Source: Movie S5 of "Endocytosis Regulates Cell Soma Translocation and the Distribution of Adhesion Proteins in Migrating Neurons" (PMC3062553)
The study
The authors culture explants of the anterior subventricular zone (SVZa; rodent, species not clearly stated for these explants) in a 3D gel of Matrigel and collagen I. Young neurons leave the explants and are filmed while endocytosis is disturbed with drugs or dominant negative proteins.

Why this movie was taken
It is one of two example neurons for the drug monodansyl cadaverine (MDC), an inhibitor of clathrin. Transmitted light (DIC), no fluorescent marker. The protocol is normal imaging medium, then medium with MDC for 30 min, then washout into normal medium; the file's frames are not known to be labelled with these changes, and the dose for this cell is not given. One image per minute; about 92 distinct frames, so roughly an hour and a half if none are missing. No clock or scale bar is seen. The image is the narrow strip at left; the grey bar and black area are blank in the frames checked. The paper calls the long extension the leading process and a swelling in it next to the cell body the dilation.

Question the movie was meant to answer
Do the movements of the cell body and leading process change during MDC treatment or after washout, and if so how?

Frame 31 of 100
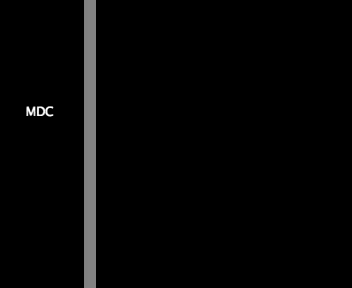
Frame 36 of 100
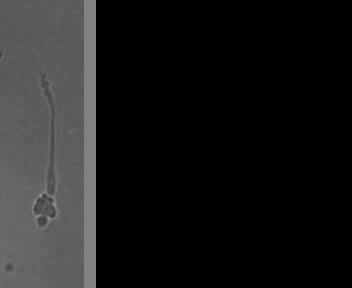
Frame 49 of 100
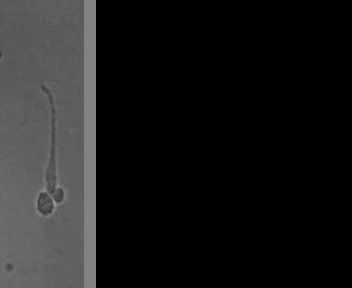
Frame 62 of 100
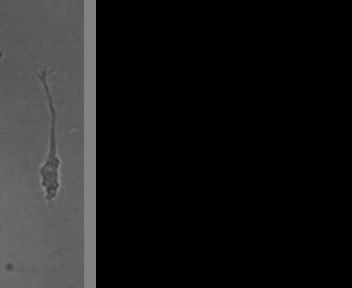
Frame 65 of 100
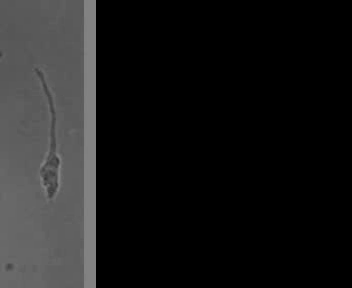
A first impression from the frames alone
Lobes emerge on one side and then the other of the junction with the dilation. Seen: a lobe grows beside the dilation in frames 36-40 and merges into the front of the cell body by about 43. A second appears on the opposite side by 46 and enlarges. In frames 46-54 a bright boundary separates this second lobe from the main cell body, while it appears joined to the neck or dilation base. Inference: contraction may be working but its output escapes around a resistant neck, or material from the dilation may herniate backward. The second lobe might therefore belong to the dilation rather than, as the notes suggest, the cell body. Clathrin inhibition could contribute by altering membrane reserve or cortex attachment, but this is untested.

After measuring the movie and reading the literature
Stalled neuron grows a bulge beside its neck
In one migrating neuron filmed in a drug that blocks clathrin, a side bulge grew at the neck as the cell body shrank and stayed about 15 minutes before the body moved on; bulges also occur in these neurons without the drug.

What cannot be tested comes first: there is no vehicle-switch movie, no label and no z-stack, so drug effect, contraction and flow stay untested, and the main event is one event in one cell.

A young migrating neuron swells its leading process ahead of the cell body and then squeezes the body into that swelling. This neuron was filmed before, during and after 50 uM MDC, a clathrin inhibitor.

The lobes are real. A knob left of the dilation grows from frame 36 and is absorbed into the front of the body by 43-45. A second appears on the right at 46, reaches about 90 px by 49, persists to 60 and vanishes as the cell moves on at 61-62. The left lobe belongs to the body. The right one is divided from the body by a bright line in 8 of 8 frames sampled, while its contact with the dilation base is dark or weakly bright. The first reader's attachment is supported.

Its origin is better placed in the body than in the dilation. Between 45 and 48 the body lost 109 px of projected area, the lobe gained 74 and the dilation 40, with the total nearly steady; body loss and lobe gain hold at three thresholds. Backward herniation should have shrunk the dilation.

Several measurements go the other way. From 48 to 54 the body regained 32 px, the dilation lost 34 and the lobe gained its last 16, so some return flow or late supply from the dilation is possible. From 54 to 60 the body lost 170 px but the dilation gained only 62. The body-to-dilation line is bright at 46-54, so no open channel is seen. A body folding out of plane remains a fair rival. I put stepwise squeezing with bulging at 0.6.

Nothing ties this to clathrin. Side lobes in MDC occur in 1 of 2 MDC neurons. Side lobes outside drug occur in 2 of 4 other movies: S4 after washout and S3 before drug and after washout. This cell squeezed through a waist before MDC and was multi-lobed at 27-30. Longer pauses in drug are reported, but one cell cannot link them to the plateau.

The paper prints the lobe in Fig 4B at 50' without comment. Its text notes transient rear bulbs in normal cells, and the nearest paper opened describes rear blebbing and squeezing in these neurons. Left as new are the position and duration of one bulge. A cytoplasmic and nuclear label during vehicle and MDC switches would decide it.

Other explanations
1) Backward herniation from the dilation: about 0.12. For: lobe joined to the dilation base; its last 16 px came while the dilation shrank (48-54). Against: during the main growth (45-48) the dilation grew 208 to 248 and the body shrank.
2) Part of the body folding or rotating round the neck, out of plane: about 0.2. For: one focal plane; folding would also shrink the body outline; no visible channel. Against: the lobe starts as a small knob on the neck with a bright line between it and the body from its first frame.
3) Separate overlapping cell or debris: about 0.02. It grows in place and merges by 61-62.
Possible added causes, not exclusive of these:
4) MDC needed for the lobes: about 0.12. For: the plateau falls in MDC and pauses lengthen in drug. Against: the body was already multi-lobed at 27-30; S4 shows no lobe in the MDC frames viewed but one after washout; S3 shows flaps before drug.
5) Medium-change or other handling stress: about 0.1. Lobe 1 is present in the first frame after the exchange, but the body was lobed before it; lobe 2 starts 10 frames later. No control.

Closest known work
Nearest opened: PMC7080992, a review stating that in SVZa cells in Matrigel nuclear translocation is preceded by myosin IIB and membrane blebbing at the rear, perhaps squeezing the nucleus forward (citing Schaar and McConnell 2005, which I did not open). Same cells and same kind of event; what is left as new is only the place (front junction, attached to the dilation base) and the roughly 15-minute duration, in one cell.
PMC6391022 (opened, abstract passage): zebrafish germ-cell blebs fill by internal redistribution at constant cell volume; different cell, volume measured.
PMC5532600 (opened): dilation formation needs dynamin and Rab5; no match for bleb or lobe at the dilation.
PMC3062553 (opened): the source.
PMC9337749 (opened by keyword): nothing useful on neurons or endocytosis.
PMC11790904 (abstract opening only): membrane tension triggers somal translocation.

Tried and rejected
Single-threshold segmentation: components merge or split in several frames, so a body/lobe/shaft partition at three thresholds was used. A pre-drug side-knob count (frames 13-22, 4-20 px) was too weak to claim a like lobe, though one is suggested by eye. Backward herniation as the main source was tested and not supported for 45-48; a small late contribution is not excluded. Four searches gave no direct match among the top results; Schaar and McConnell 2005 was not returned.

